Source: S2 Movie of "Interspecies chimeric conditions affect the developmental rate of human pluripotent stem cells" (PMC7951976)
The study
The authors mix human embryonic stem cells (H9 line) with mouse epiblast stem cells, differentiate them together towards neural fates, and use RNA sequencing over six weeks to ask whether the presence of one species' cells changes the developmental timing of the other's.

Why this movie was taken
It is part of the basic description of the mixed culture. Single cells were seeded on Matrigel at 10% human and 90% mouse in neural differentiation medium containing Noggin. Human cells express H2B-mCherry (red, nuclei); mouse cells express EGFP (green, cytoplasm). Red and green fluorescence are overlaid on phase contrast in one panel. It is a second field of view of the time course in S1 Movie, played at 3x the frame rate. 10X objective, one image every 30 min for about 6 days from day 1 of differentiation; the printed clock runs from 00:00 to 143:00 (hours). Medium was changed about every 24 h, and some images with condensation were removed, so small jumps are possible. Scale bar 200 µm.

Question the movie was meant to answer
How do the human and mouse cells behave and arrange themselves relative to each other when grown together?

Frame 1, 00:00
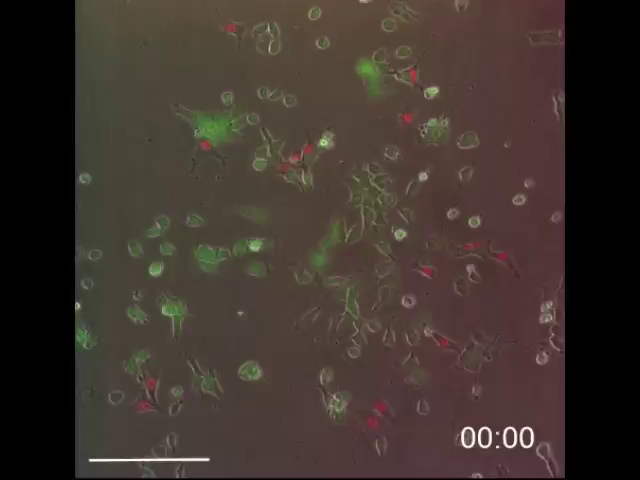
Two primed pluripotent populations share this dish: human embryonic stem cells, identified by H2B-mCherry in their chromatin, and mouse epiblast stem cells, filled with cytoplasmic EGFP. Both resemble post-implantation epiblast, an epithelium whose cells normally hold together through cadherins and grip laminin-rich matrix, here Matrigel, through integrins. Noggin blocks BMP signalling and so favours neural over epidermal fate. Each species usually follows its own clock, with mouse cells differentiating faster than human cells. The wider study asks whether neighbours can shift that timing; this movie asks where the two kinds of cell settle relative to each other.

At the start, the culture is still recovering from dissociation. Most cells sit alone or in loose groups with bare matrix between them. Many mouse cells are round and phase-bright, so probably weakly attached, dividing or dying, while others have flattened and joined small clusters. EGFP varies widely between cells, probably reflecting uneven expression and cell thickness. About fifteen human nuclei are scattered among far more mouse cells, roughly matching the seeded 10%. Several human cells have spread and extended long processes, and some already touch mouse cells. With cells this sparse, these contacts could be chance, so they do not yet show either mixing or sorting.

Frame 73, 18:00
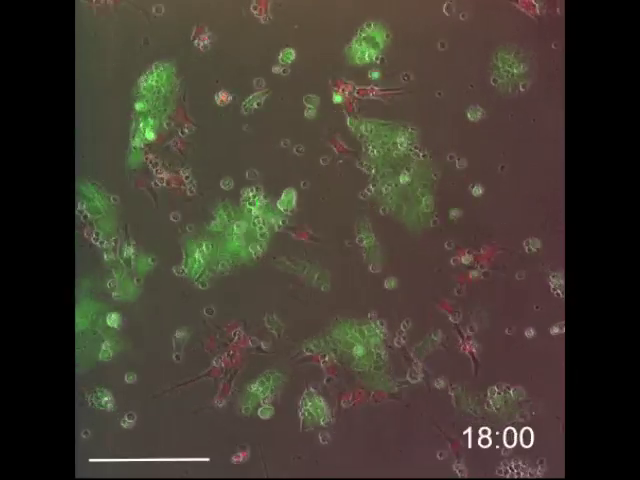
The mouse cells are rebuilding an epithelium, while the human cells gather mostly with each other. Scattered mouse cells meet, form strands and small islands by about 9 h, then merge into compact EGFP-filled sheets with tightly apposed borders. Joining within hours is too fast for division alone, so migration and adhesion must contribute. Cadherin junctions and actomyosin tension probably draw the islands together; a long mouse bridge linking two groups at 12–15 h has parted by 18 h, consistent with such pulling.

H2B-mCherry nuclei now lie in small groups along mouse colony edges or in the gaps, rarely inside the sheets. Division builds part of this pattern: one isolated human pair becomes four cells by about 4 h and about eight by 14 h, with no other human cells nearby to join. Human cells also find each other again, because one of those four, which had crawled about 100 µm away on a long process, rejoins its group between 12:00 and 13:00. Another group stays beside the same mouse colony from 6 h onward. Clonal growth and mutual adhesion therefore probably act together, and sorting from mouse cells is not yet proven. Small round bodies accumulating on both cell types are probably dying cells or their fragments.

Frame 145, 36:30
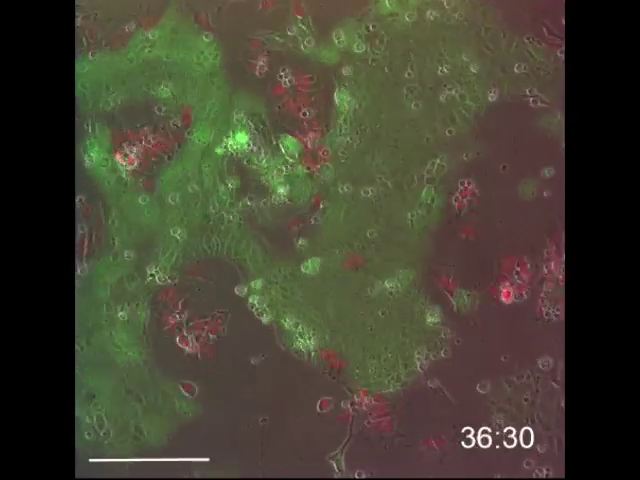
The mouse islands now spread and fuse into one connected epithelium that flows around the human groups instead of mixing with them. EGFP-bearing tissue grows from roughly 30% of the field at 18:00 to about 60% at 36:30, closing most gaps between neighbouring islands but leaving broad bare matrix on two sides. Proliferation probably supplies cells, while crawling and flattening extend the sheet; cells bridging former islands are elongated and aligned, as expected under traction. Spreading now outweighs contraction. Weaker EGFP in many areas probably reflects thinner cells, though uneven background across the field contributes.

Mouse arms meet around one human group and enclose it by about 33 h, yet its H2B-mCherry nuclei stay together. Another human group radiates long processes at 27 h, then rounds up into a tighter cluster by 36:30 with bare matrix still beside it, so human cells can draw together without being squeezed by mouse tissue. A few human nuclei are trapped where two mouse sheets joined, showing that merging can also impose mixing. Clonal growth still contributes to clustering, but continued segregation despite extensive contact strengthens the case for sorting.

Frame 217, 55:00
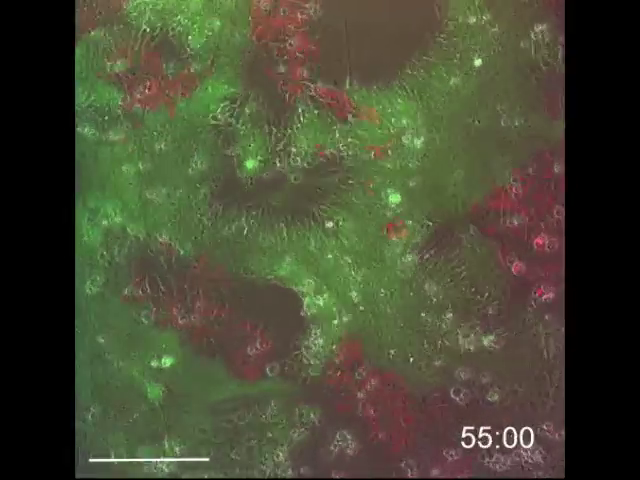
The two species now pack the dish as adjoining tissues, and pulling within the mouse epithelium reshapes their borders. The mouse sheet covers much of the lower gap, yet a bare area beside the upper human group opens by 45:30. Mouse cells around it are elongated perpendicular to the margin, suggesting that tension outpaces spreading there, though weakened adhesion or local cell loss could contribute. Between 51:30 and 52:30 this gap widens abruptly, its mouse margin standing back by roughly 50 µm, and a pocket beside the lower human group gains a smooth, taut edge. Most loose round bodies vanish and the whole field shifts in the same hour, so a medium change probably rinsed the culture and may have triggered retraction of a sheet already under tension. Bright, crowded mouse ridges are probably thickened tissue.

Human patches enlarge despite this encirclement. On one side, separate groups join into one field of H2B-mCherry nuclei, probably through division plus spreading. The group that had compacted at 36:30 opens again by 39:30, with cells radiating from a centre, so that compaction was brief. This radial pattern does not establish a neural rosette.

Sorting remains incomplete: the upper group's tail stretches and sheds nuclei into mouse tissue, while a small trapped cluster persists.

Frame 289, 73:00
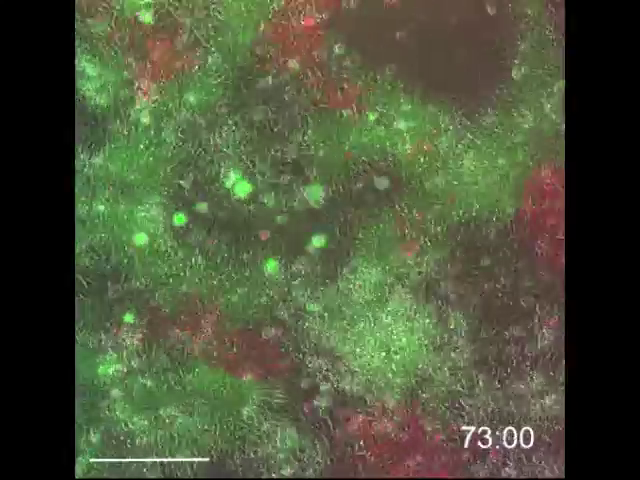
The mouse epithelium is redistributing into dense mounds joined by thinner regions, while the human groups stay separate and become more compact. From about 58 h, mouse cells between the lower human groups crowd into a bright, granular mound, and elongated cells radiate from it. A thin, dark area opens beside it by 61–64 h and is partly repopulated later. Contractile tension probably gathers this tissue, with division adding cells. Neuroepithelial thickening is plausible, but no marker here tests fate.

Elongated cells with little EGFP fill the bare pocket beside the lower human group by about 67 h, so weak EGFP does not mean empty matrix. The upper gap persists.

The human patches no longer expand: several condense, and the one at the field edge recedes. Compaction, displacement by mouse tissue or cell loss could contribute. The small trapped cluster stretches and scatters into strung-out nuclei, so mouse tissue flow can pull small human groups apart. More round bodies, mostly EGFP-bearing, change position between frames; they are probably detached, dying cells.

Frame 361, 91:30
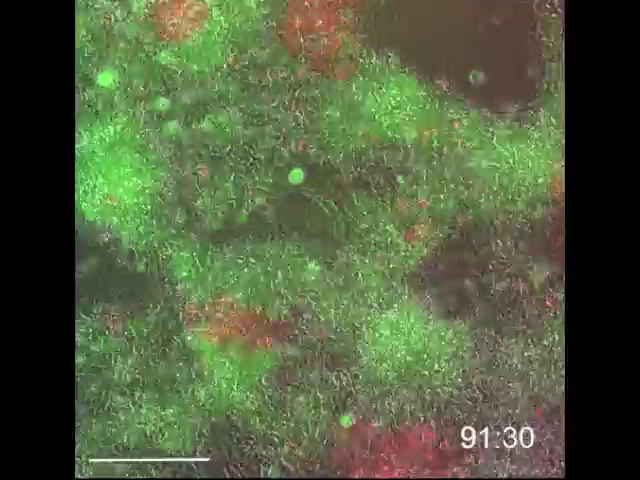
The mouse epithelium keeps contracting into discrete mounds, and thin cells then repopulate some of the spaces this opens. Between 74:30 and 75:30 the field shifts and nearly all the round bodies vanish together, probably rinsed off at a medium change, which supports their being detached. Over the next 1–2 h the sheet opens cleanly at one edge and beside the small human cluster, reaching about 80 by 110 µm there by 77:00, with smooth, taut margins; the thin central area also shows bare patches. Retraction that continues after the rinse favours tension in living tissue, perhaps triggered by the disturbance, rather than simple washing away. The mound between the edge and central openings condenses into a bright, sharply bounded mass by about 85 h, with elongated cells fanning from its rim, then its border loosens. Proliferation probably adds bulk. Sparse, weakly EGFP-bearing cells cover much of the central area by 88 h, while the upper gap persists.

Human groups remain coherent beside these mounds. The lower one is drawn into a narrow strip by 79:30, then shortens as a mouse mound forms against it, suggesting mechanical coupling or compression. The upper group's tail shortens and breaks up, leaving scattered nuclei among mouse cells, so sorting stays incomplete. New round bodies appear by 85:30.

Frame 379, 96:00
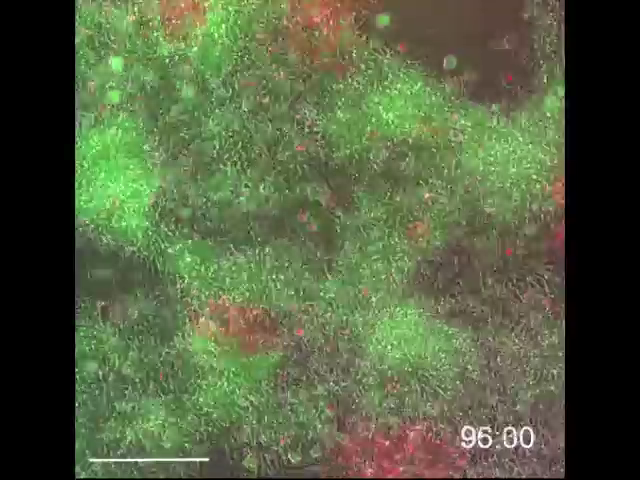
Rearrangement has slowed into a largely stable patchwork: the mouse mounds hold their places while thin cells continue to cover the central opening. Fine, elongated texture spreads across most of its smooth area, gradually from about 93 h, consistent with cells crawling in from the margins, with division possibly contributing. The upper gap and the opening at the field edge stay largely bare, so closure is local; tension, cell density or matrix condition could each explain the difference.

Human groups remain separate, and the lower one shortens slightly against its mouse mound, with no clear invasion by either tissue.

From about 93 h, compact, intense H2B-mCherry bodies appear over the upper gap and mouse tissue, many changing position between frames. They are probably detached human cells with condensed chromatin, or their fragments, so human cells are probably being lost too. Isolated H2B-mCherry spots over mouse tissue are therefore weaker evidence of mixing than I implied earlier.

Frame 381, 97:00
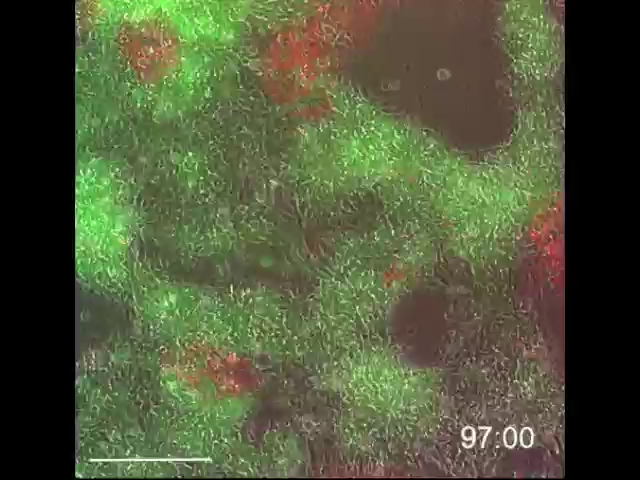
The attached tissue keeps its arrangement over this hour, while most loose cells are lost. The whole field shifts together, so the apparent travel of mounds and human groups is not migration. The shift and the near-simultaneous loss of round bodies fit a medium change that rinsed them away. Many isolated H2B-mCherry spots go with them, strengthening the view that these were detached, probably dying human cells, whereas the small human cluster beside the mouse tissue remains and so is probably anchored.

A round, smooth-edged bare area now interrupts the thin, weakly EGFP-bearing tissue near that cluster, where texture was faint before. Tension may have widened a weak spot, or rinsing may have torn it; its abruptness makes slow cell displacement alone unlikely.

The newly exposed upper tissue shows one compact human group almost ringed by dense mouse cells and another bordering the upper gap, further evidence of segregation into adjoining patches.

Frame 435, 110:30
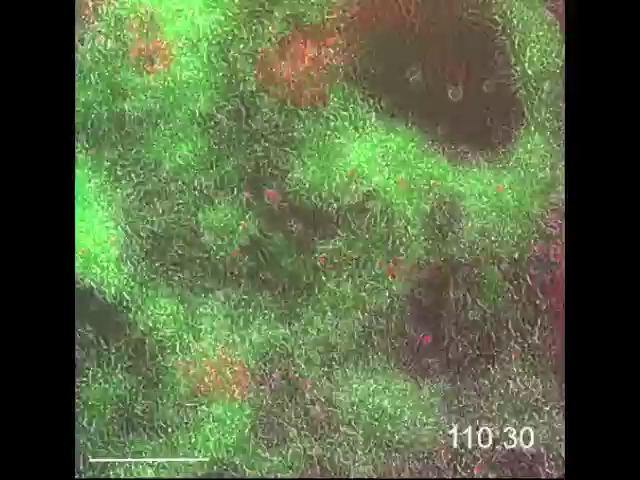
Thin, elongated cells repopulate the round bare area beside the small human cluster, leaving only a narrow smooth strip. Cells enter unevenly, mainly from the weakly EGFP-bearing side, and the opening becomes oblique before shrinking. This fits crawling and spreading better than even purse-string closure, with division possibly contributing. Most of these cells lack clear H2B-mCherry nuclei, so they are probably mouse cells with little EGFP. Closure within about 13 h shows that the matrix there still supports attachment.

The upper gap stays open and its lower margin shifts outward slightly. From about 106 h, fine streaks with faint H2B-mCherry signal fan into it from the adjoining human group, suggesting that human cells have begun to spread into this space.

The main human groups remain segregated, but the lower one becomes shorter and more diffuse, and the edge field recedes and dims. Displacement, thinning, overlying mouse cells or cell loss could contribute. Intense, changing H2B-mCherry bodies reappear from 103:30, consistent with continuing human cell death.

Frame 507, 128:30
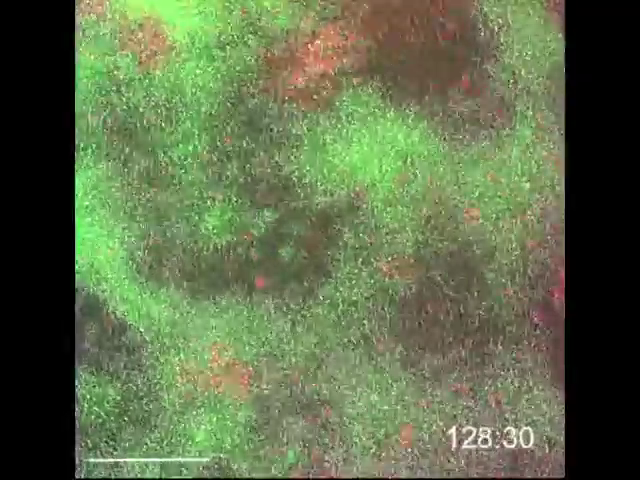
The long-standing upper gap starts to fill, but not from an advancing mouse front. From about 114 h a thin, weakly EGFP-bearing texture appears first inside the gap, near its far side, while a smooth strip still separates it from the lower mouse margin; that margin stays visible as texture spreads to it by about 122 h. Crawling cells and loose, settled cells are both possible. Settling is plausible because H2B-mCherry bodies lie within the new layer, it looks granular rather than aligned, and loose material has gone unrinsed since 97:00. Its species is therefore unclear.

On the gap's upper side, diffuse H2B-mCherry signal extends farther in from the adjoining human group. Human cells may be spreading there, but no clear nuclei resolve, so light from thick tissue remains possible.

The mouse band beside the gap gathers into a rounder mound while its arm dims, and the lower mound flattens into diffuse tissue, so the epithelium still redistributes locally.

The main human groups hold their places. The group beside the gap becomes more elongated, with stronger H2B-mCherry on its gap side, perhaps from crowding or thickening. Scattered H2B-mCherry spots increase from about 119 h, so loss or dispersal of human cells probably continues.

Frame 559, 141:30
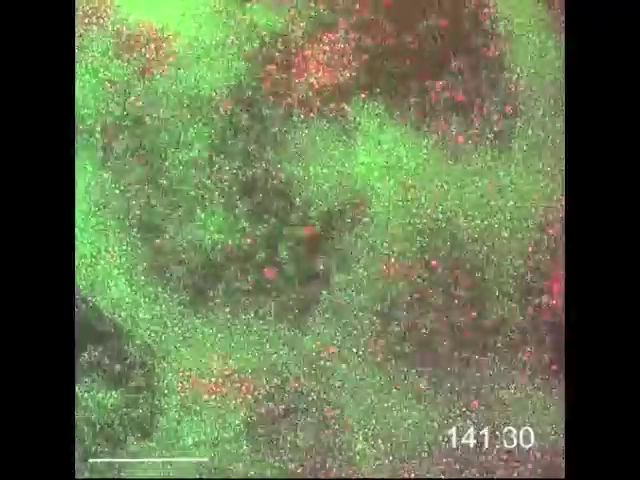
The culture ends this interval as a persistent mosaic: both tissues keep their places, without clear invasion by either. The mouse mound beside the upper gap keeps a nearly constant EGFP profile. It looks narrower from 139:00, but this coincides with a field-wide switch from elongated to dotted texture that is probably a focus change, so neither real narrowing nor widespread rounding or death is established. The lower human group flattens into a strip along the mouse tissue, probably stretched or compressed by it, while the group beside the gap becomes rounder.

Loose material, much of it human, keeps accumulating. Intense H2B-mCherry spots gather on the textured corner of the upper gap and, from 132:30, over the thin tissue near the small human cluster. Many change position between frames, fitting detached, dying human cells with condensed chromatin better than invasion. They lie thickest where the gap has gained its new layer, so settled cells and debris probably make up part of that cover. Much of the gap's upper part stays smooth, apart from the diffuse H2B-mCherry signal near the human group.

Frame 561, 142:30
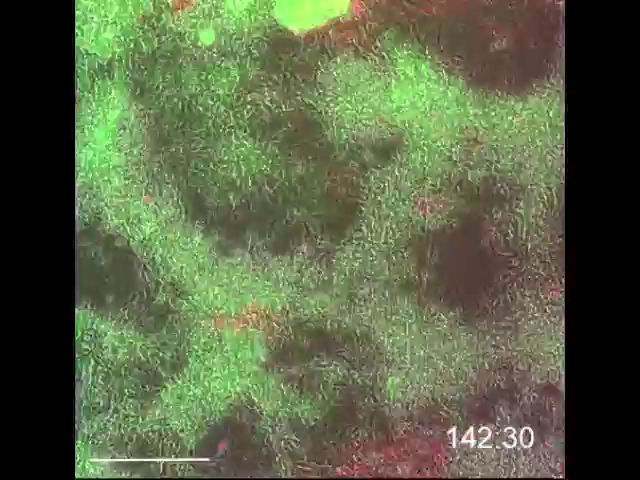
The attached tissues keep their arrangement, while loose bodies and the cover over the bare areas disappear. The whole field is displaced together, so the apparent travel of the mouse mound and human groups is not migration. As at 97:00, a medium change probably rinsed the culture: most scattered H2B-mCherry spots go, but the small human cluster and lower human strip remain anchored.

The textured corner of the upper gap is bare again right up to a clear mouse margin, so its layer was probably settled or poorly attached cells and debris, not established epithelium. A smooth area of roughly 130 by 230 µm reopens beside the small cluster, larger than the one exposed at 97:00; elongated cells had entered there, so weakly attached living cells were probably lost too, or the sheet retracted. The return of elongated texture elsewhere supports a focus change at 139:00 rather than widespread rounding.

Two smooth-edged, EGFP-rich bodies appear, the larger over 100 µm wide and lying against the human group beside the gap, which it partly hides. They are probably detached mouse aggregates or peeled tissue, since local growth within an hour is implausible. Newly exposed human tissue at the lower edge again forms a coherent patch, consistent with segregation.

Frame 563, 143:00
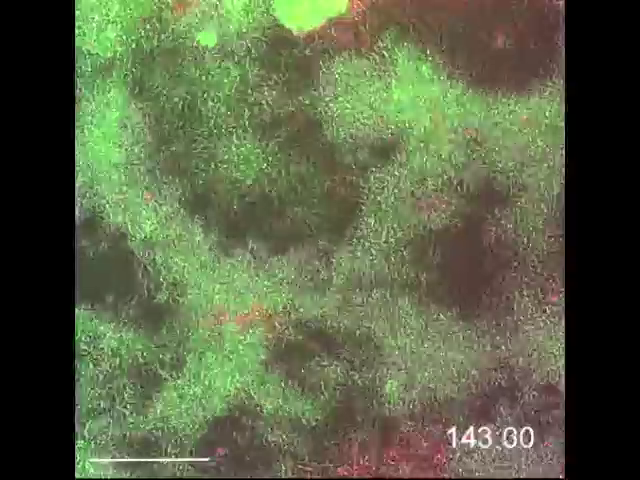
Neither tissue visibly rearranges in this last half hour: the mouse ridges, lower human strip and small human cluster all keep their places, and the smooth areas stay open. The slight softening of cell texture is probably a focus change. The two EGFP-rich bodies stay beside the same tissue, though their outlines look less smooth, so they have probably settled or attached rather than drifting freely; half an hour is too short to show whether they will join the epithelium.

The culture therefore ends as a patchwork, with coherent human groups bordered by mouse epithelium and only limited intermingling. Early gathering of human cells and their persistence through days of mouse tissue flow support sorting, probably through differences in adhesion or tension, but clonal growth could produce part of this pattern. The long shared borders give both species lasting contact, although this movie cannot show whether that contact alters developmental timing.

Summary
Human and mouse primed pluripotent cells attach to the same matrix but build separate tissues. At 00:00 most are single cells or loose groups, with about fifteen H2B-mCherry nuclei among many EGFP-bearing mouse cells. By 18:00 mouse cells have joined into compact islands, probably through migration and cadherin adhesion, while human cells lie in small groups at island edges, built partly by division and partly by cells rejoining. Between 18:00 and 36:30 the mouse tissue grows from about 30% to 60% of the field and flows around the human groups, which then enlarge until about 55:00, probably by division and spreading. From 55:00 to about 91:30 the mouse epithelium gathers into dense mounds separated by thin or open areas, probably under actomyosin tension, while several human patches condense or recede. Medium changes probably explain the sudden loss of loose bodies at 52:30, 75:30, 97:00 and 142:30, when or after which openings also widen or reappear. Later rearrangement is slower, and loose H2B-mCherry bodies suggest continuing human cell death. Coherent human patches beside mouse epithelium remain at 143:00.

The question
The movie answers this partly. The arrangement is clear: the species share long borders but mostly occupy separate patches, with human groups as islands within or beside a mouse epithelium. Scattered cells at 00:00, adjoining patches at 55:00 and persistent human groups at 96:00, 128:30 and 143:00 show this. The companion field in S1 Movie shows the same outcome, with a coherent human patch beside mouse tissue until 143:00. Segregation is incomplete, because small human clusters become trapped or strung out in mouse tissue, although some isolated H2B-mCherry spots are probably dead cells. The mechanism is unresolved: one human pair visibly grows into a group of about eight by 14 h, so clonal growth contributes, while a straying cell that rejoins its group and persistence despite mouse tissue flow favour sorting. Two fields cannot show how general the pattern is, and the movie does not test developmental timing.

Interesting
1. The mouse epithelium breaks into mounds and openings between 55:00 and 91:30, and some openings grow abruptly at or soon after probable medium changes. A sheet under tension may retract when disturbed; I am moderately confident of this, though weaker adhesion or cell loss could contribute. Laser cuts, traction microscopy, mild myosin II inhibition and a comparison of gentle with standard medium changes would test it.

2. Human patches stop expanding after about 55:00, and several condense or recede while mouse tissue becomes dense; condensed H2B-mCherry bodies appear later. Cell competition is possible: in other co-cultures of primed human cells with mouse epiblast stem cells, only the human cells underwent apoptosis, through direct contact (PMC8096873). My confidence is low here, because thinning, displacement or overlying cells could hide nuclei, and many mouse bodies detach too. Human-only cultures at matched density, with a live caspase reporter and nuclear counts in confocal stacks, would test this.

3. Elongated cells with little EGFP enter some openings, but the granular layer that fills part of the upper gap after about 114 h is gone at 142:30, leaving a clear mouse margin. It was probably settled cells and debris, accumulated without a visible rinse since 97:00; confidence is moderate. Why mouse cells do not cross this gap remains open: matrix loss, weak attachment or tension could explain it. Laminin staining, recoating the gap, a viability dye and a mouse nuclear marker would test these.

